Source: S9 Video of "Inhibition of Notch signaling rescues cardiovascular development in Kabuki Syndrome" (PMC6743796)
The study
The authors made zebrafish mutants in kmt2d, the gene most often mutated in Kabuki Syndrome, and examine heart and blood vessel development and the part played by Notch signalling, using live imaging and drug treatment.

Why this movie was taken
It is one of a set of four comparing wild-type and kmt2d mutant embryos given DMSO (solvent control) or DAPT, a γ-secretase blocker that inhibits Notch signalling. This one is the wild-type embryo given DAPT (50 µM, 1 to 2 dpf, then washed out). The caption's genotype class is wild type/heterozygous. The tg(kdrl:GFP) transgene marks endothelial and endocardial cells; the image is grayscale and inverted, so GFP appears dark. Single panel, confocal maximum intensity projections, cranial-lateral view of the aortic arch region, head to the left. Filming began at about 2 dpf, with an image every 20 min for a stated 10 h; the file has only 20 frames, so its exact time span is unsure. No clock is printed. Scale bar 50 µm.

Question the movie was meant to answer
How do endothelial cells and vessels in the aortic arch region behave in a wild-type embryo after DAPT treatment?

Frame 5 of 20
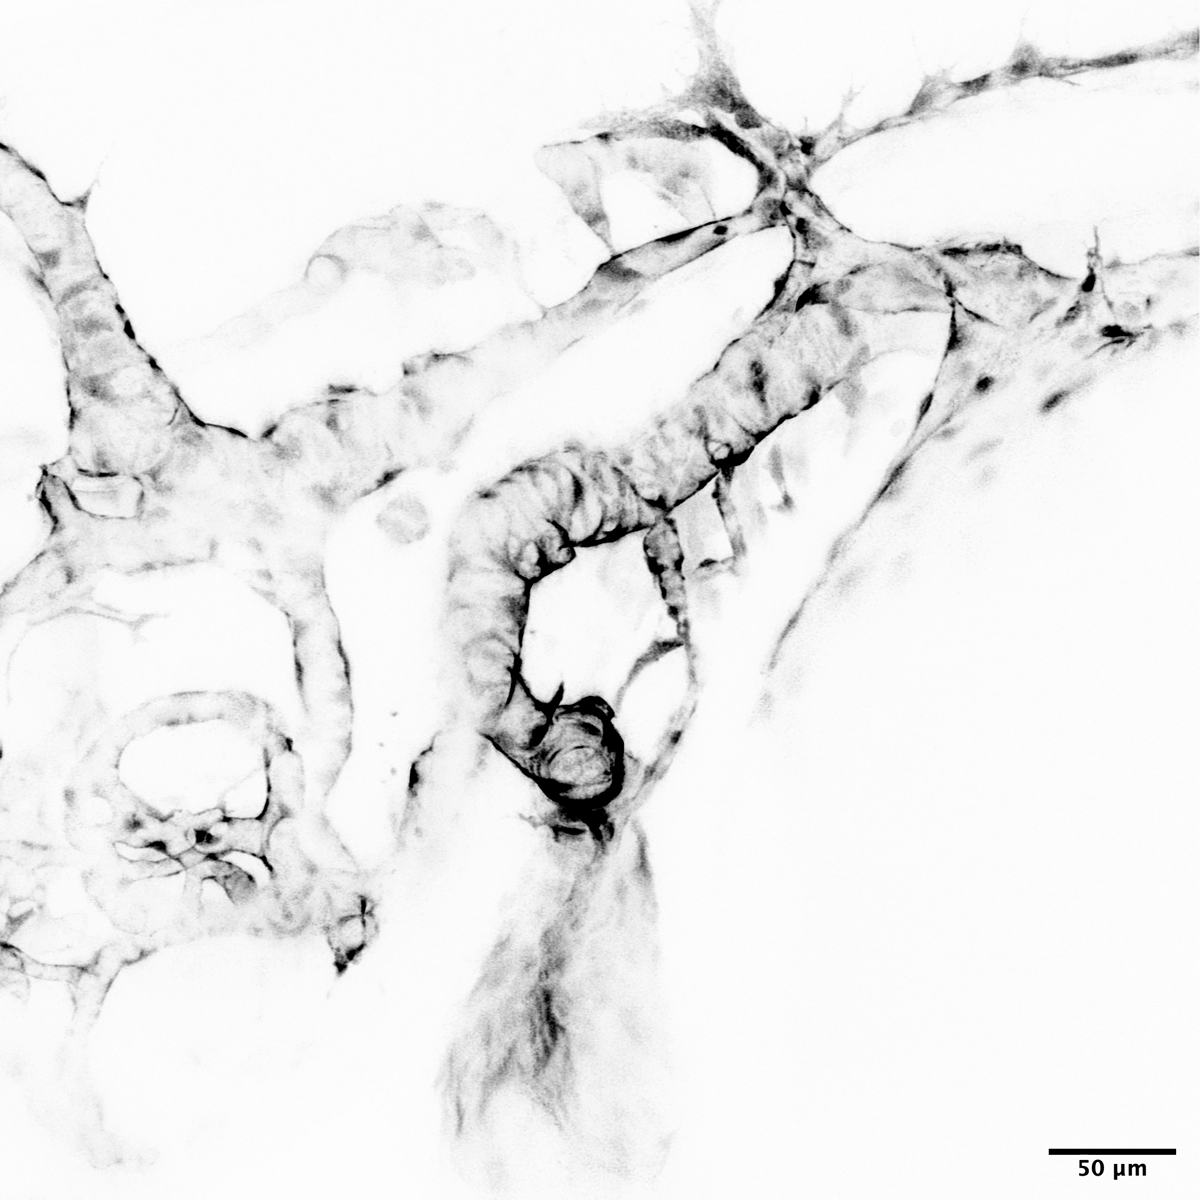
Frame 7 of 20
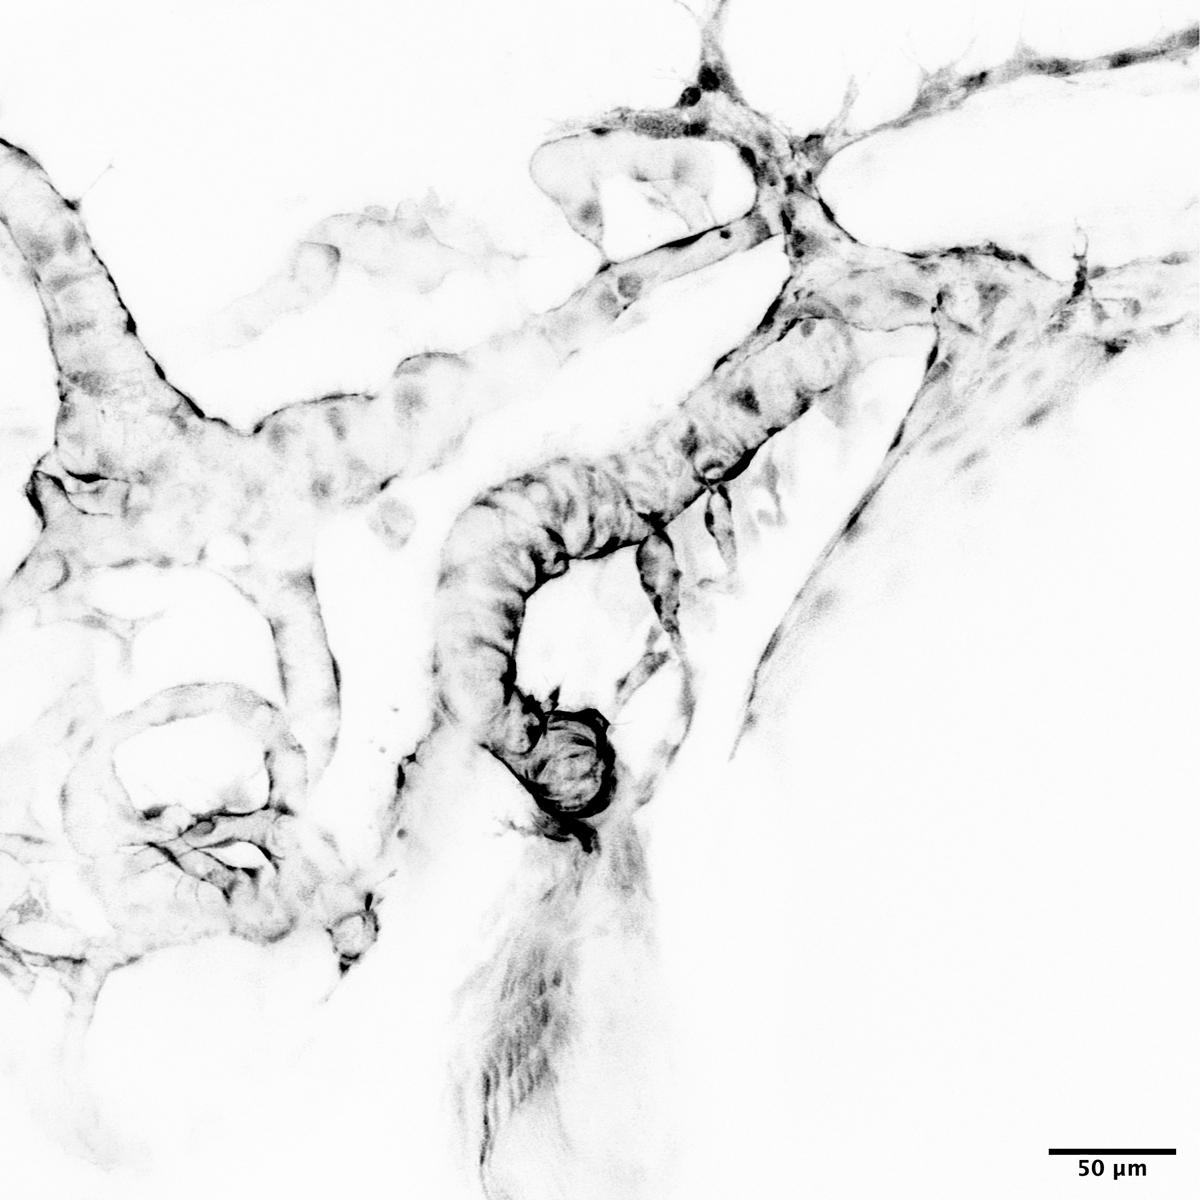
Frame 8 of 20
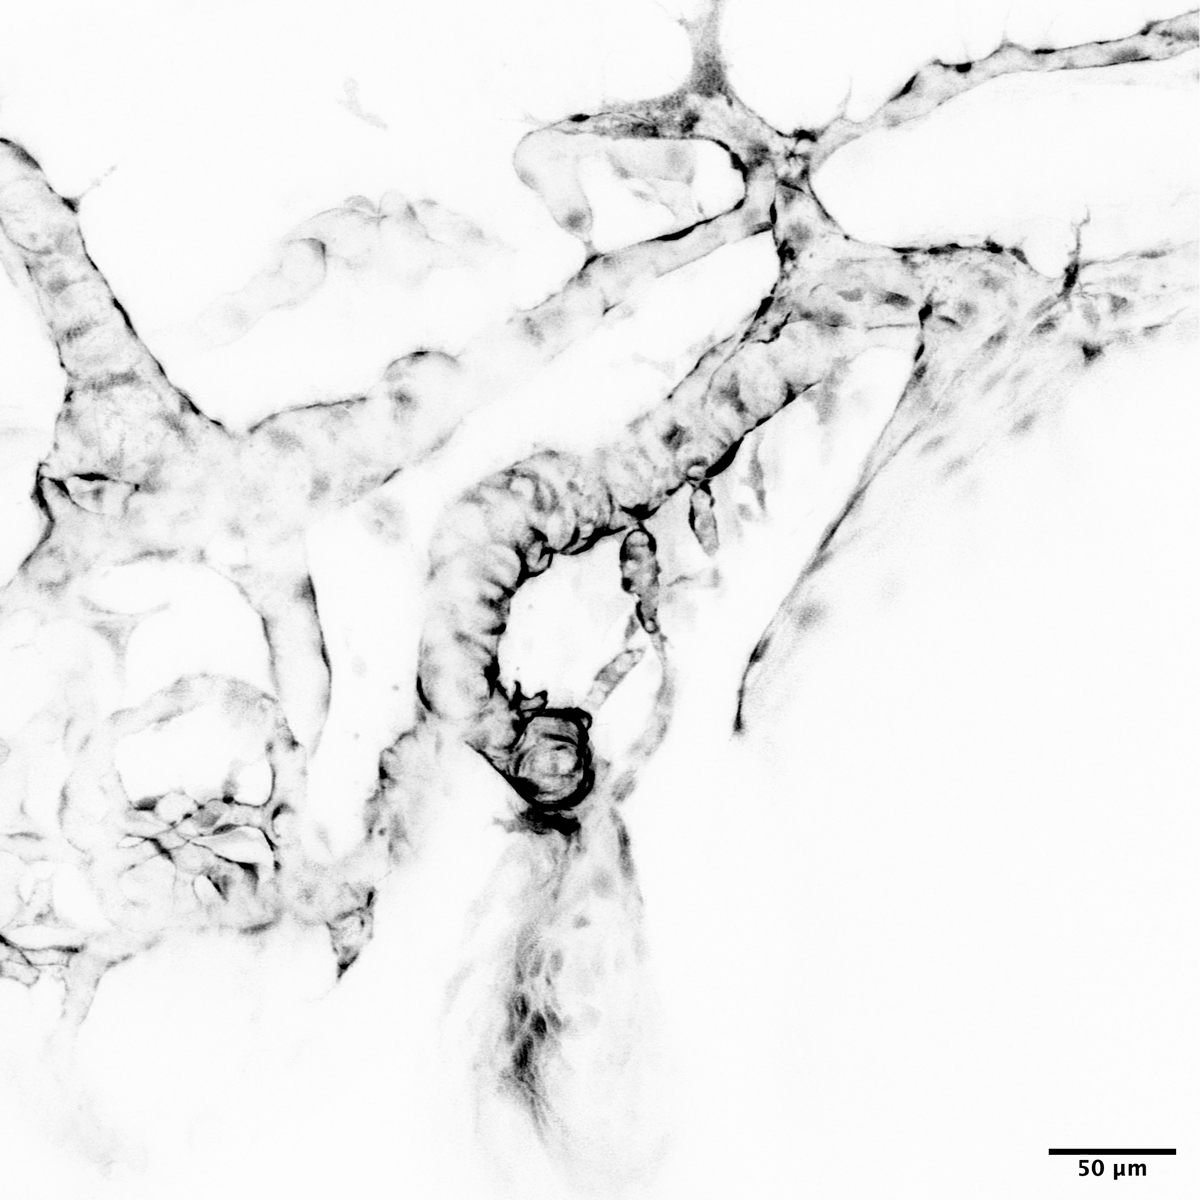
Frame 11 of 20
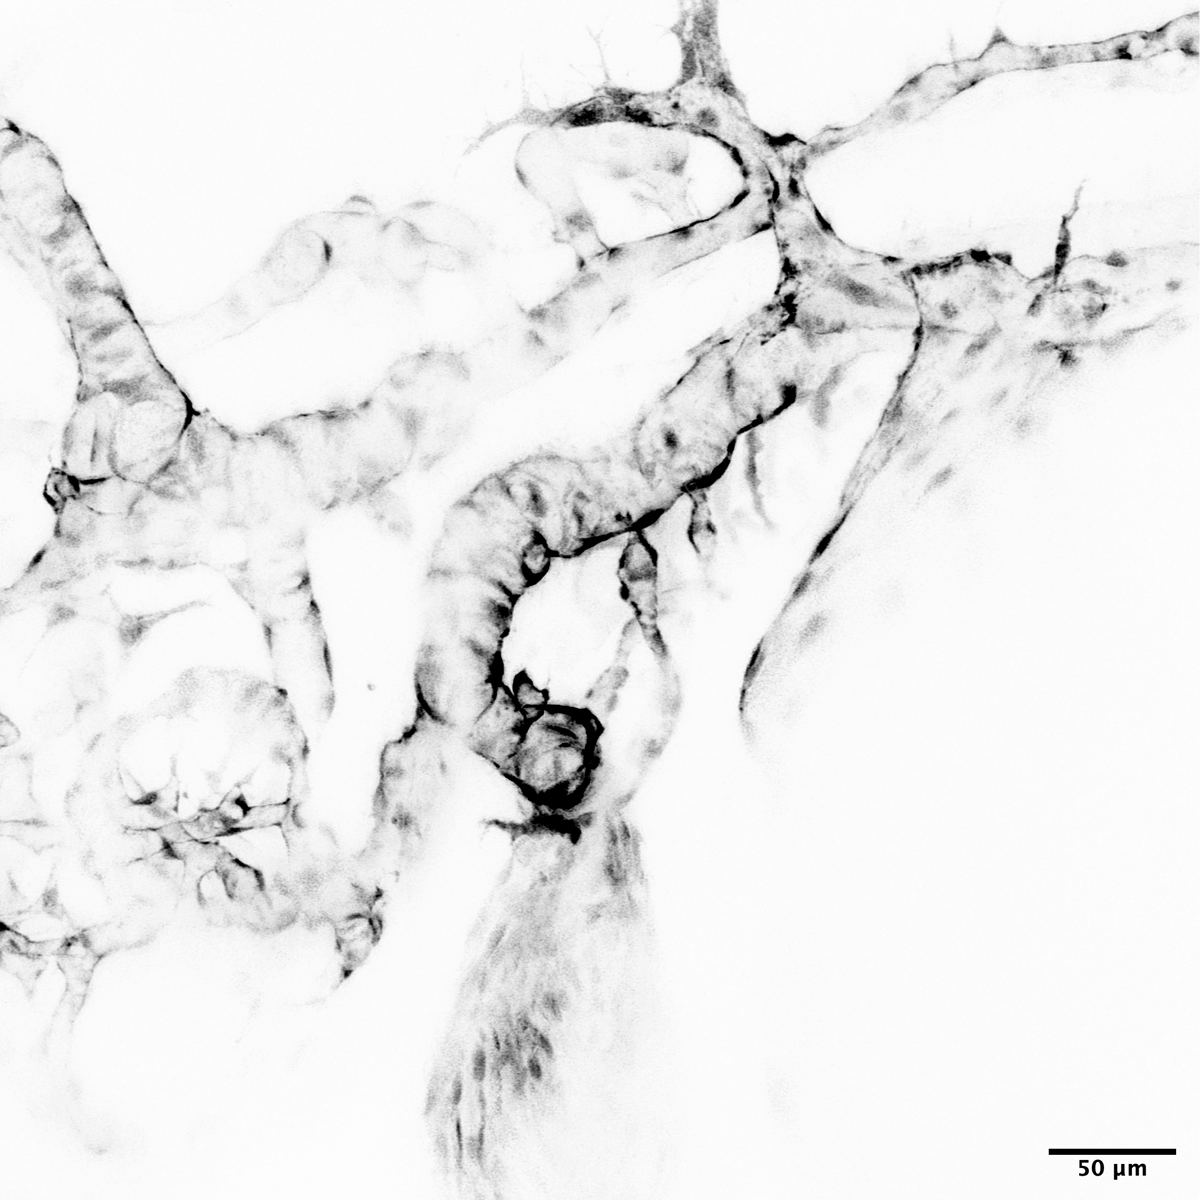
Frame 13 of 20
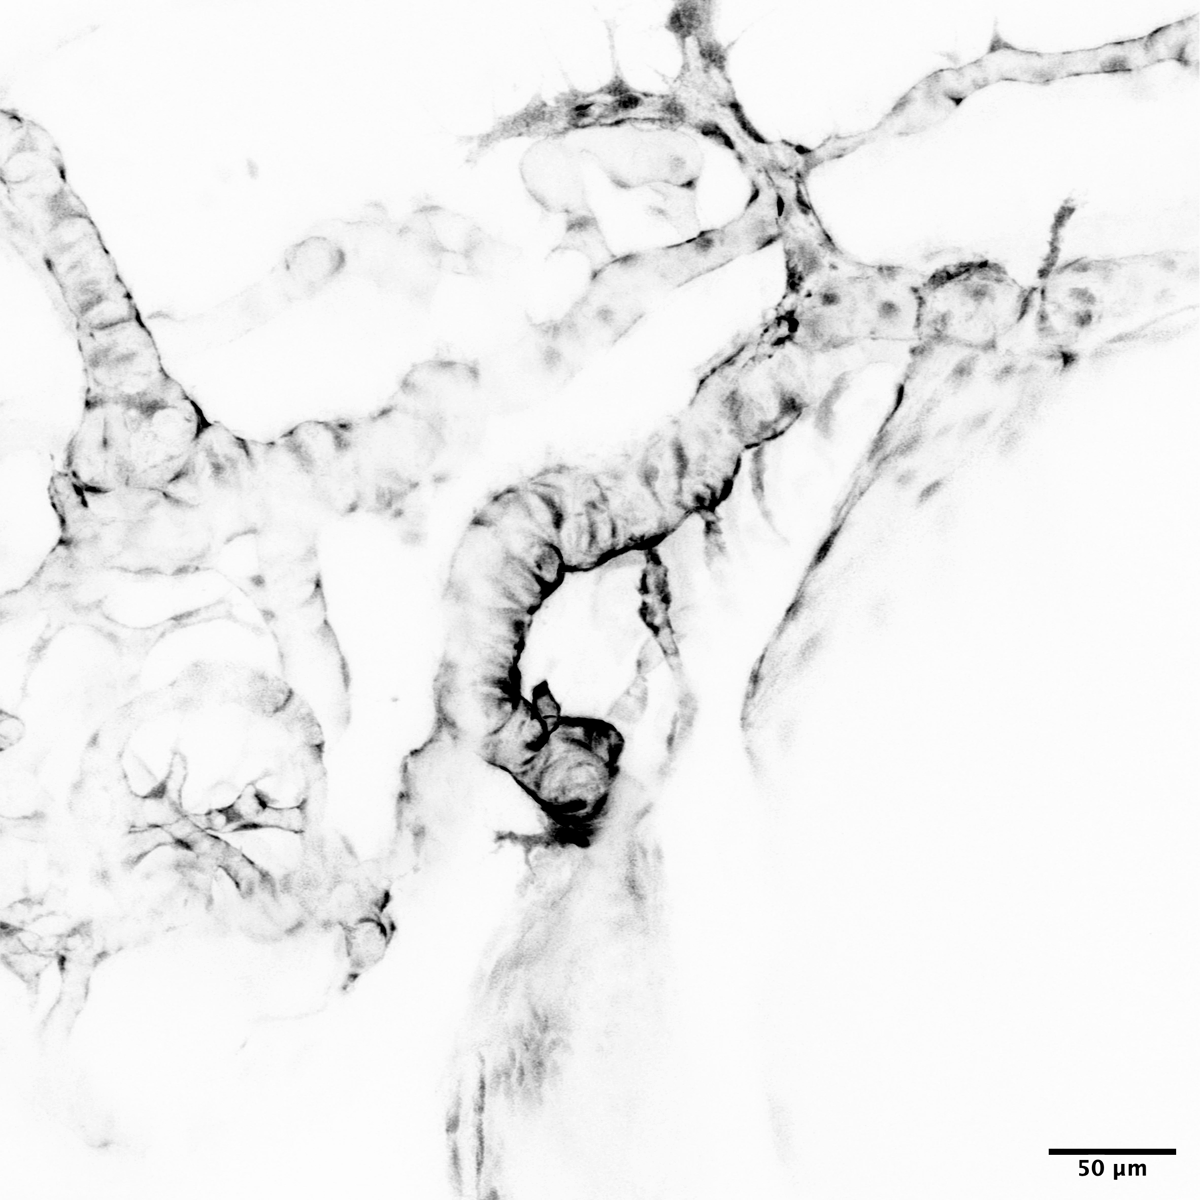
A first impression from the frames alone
A probable rear arch artery repeatedly gains and loses lumen pockets and never becomes a stable tube. Seen: the solid cord gains two margins by frame 4, swells to a teardrop by frame 7 and is a capped, multi-pocket segment at frame 8. It has one large oval space at frame 12, a beaded cord at frame 13, pockets at 14, a cord at 15, a ladder of pockets at 16, two walls at 19 and a pinched chain at 20. Known: rear arches normally become perfused near this stage, and lumen can deflate and reinflate in pruning veins. Inference: lumens may inflate locally but drain because no patent joint with the artery forms, so the fault could lie in anastomosis rather than in sprouting. Heartbeat phase at sampling could produce part of the swing.

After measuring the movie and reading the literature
Arch artery hollows out, briefly narrows, reopens
In one zebrafish embryo given a Notch blocker, the third aortic arch artery began as a solid cord, turned hollow between two successive images, nearly closed in one later image and slightly narrowed in another, and was hollow again at the end.

What could not be tested comes first: there is no blood tracer, no heart-gated imaging, and no DMSO embryo filmed while its arches open. Everything below rests on one artery in one embryo.

The branch is the third aortic arch artery (AA3), as the paper labels it. It begins as a solid cord. Between frames 3 and 4 it hollows: width goes from 9.9 to 14.7 µm and centre signal relative to the walls from 0.89 to 0.24. It stays hollow to frame 12, is slimmer but hollow at 13, nearly closes at 15 (10.7 µm, 0.55), and is hollow from 16 to 20. That is one near-closure and one weak dip in 17 hollow frames. The distal part widens from about 4-7 to 15 µm by frame 18, but is too faint to measure at the end, and the upper part is no wider at frame 20 than at frame 1.

The first reader therefore saw something real but overcounted it. The 'ladder' and 'pinched chain' are hollow vessel with dark wall spots; similar beads and rungs mark two DMSO arches that stay open in 20 of 20 frames (by eye; automated widths there were unreliable).

My reading is a new lumen not yet steadily filled. Known relatives are oscillating pockets in the forming dorsal longitudinal vessel and deflating, reinflating veins during pruning. Heartbeat phase remains a serious rival: both parts of AA3 dip at frame 15, and one site on the parent artery has its lowest value there, though another does not. Early regression is also open, since arches of another DAPT wild type look thin at 84 hpf. A missing joint with the artery, and any role for DAPT, are untested.

The passages read of the source paper do not describe these changes. Its Fig 9 panels are captioned as last time points. By eye, both DAPT panels checked (9B, 9D) match frame 1 of their movies, whereas the DMSO panel 9A matches the last frame of its own. If the movies run forward, late controls are set beside early treated embryos. Signal loss and sprout outgrowth suggest this movie does, but signal is flat in S10, so reversal is not excluded; it would turn AA3 hollowing into collapse.

A useful test is fast imaging of AA3 with a blood tracer and junction marker in stage-matched DMSO and DAPT siblings from about 36 hpf.

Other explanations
1. Heartbeat phase at sampling (about 30% for the dips). For: ungated stacks; upper and distal parts both dip at 15; at one LDA site frame 15 is the lowest of its series (35.7 µm; others 38.5 or more). Against: at another site frame 15 is 38.5 µm in a 35.3-40.5 range; open DMSO arches never look like cords. Nearest LDA site too noisy (42-56 µm).
2. Failed anastomosis or early regression (about 15%). For: persistent narrow neck, late decline in upper width and GFP, thin arches in another DAPT embryo at 3 dpf. Against: distal widening to frame 18, two walls at 16-20; GFP falls across the whole image.
3. Projection, tilt or z-steps (about 5% for frame 15; likely cause of many 'pockets' and 'rungs', which also occur in open DMSO arches).

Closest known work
Nearest: PMC11564304 (opened, passages): luminal pockets oscillate with local constrictions along junctions before joining, in the zebrafish DLAV. Same: unstable lumen in a forming vessel. Differs: vessel, reporters, timing. Left as new: one near-closure in one AA3 after DAPT.
PMC4401649 (opened, passages): lumen deflates and reinflates in pruning subintestinal veins. Same: reversible collapse; differs: vein regression.
PMC7847271 (opened, passages): PAAs 3-6 form from nkx2.5+ clusters that sprout dorsally. Same vessels; no lumen cycling in passages read.
PMC5338034 (opened, passages): stat4 loss narrows PAAs 3-6 and stops flow. Same vessels; cause and dynamics differ.
PMC6743796 (source, opened): no lumen dynamics in passages read.
PMC8380458 (not opened, search listing only): Rasip1 in anastomosis and lumen formation.

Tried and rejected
Fixed-threshold row widths were contaminated by neighbouring tissue; replaced by straightened profiles. Automated widths for DMSO AA4/AA5 gave CVs of 0.33, 0.13 and 0.21, larger than AA3 frames 4-20 (0.12). Taken at face value that opposes a steady control, but pale lumens split the mask and axes drifted, so I judged the control by eye. LDA calibre does not settle heartbeat phase. One script failed.

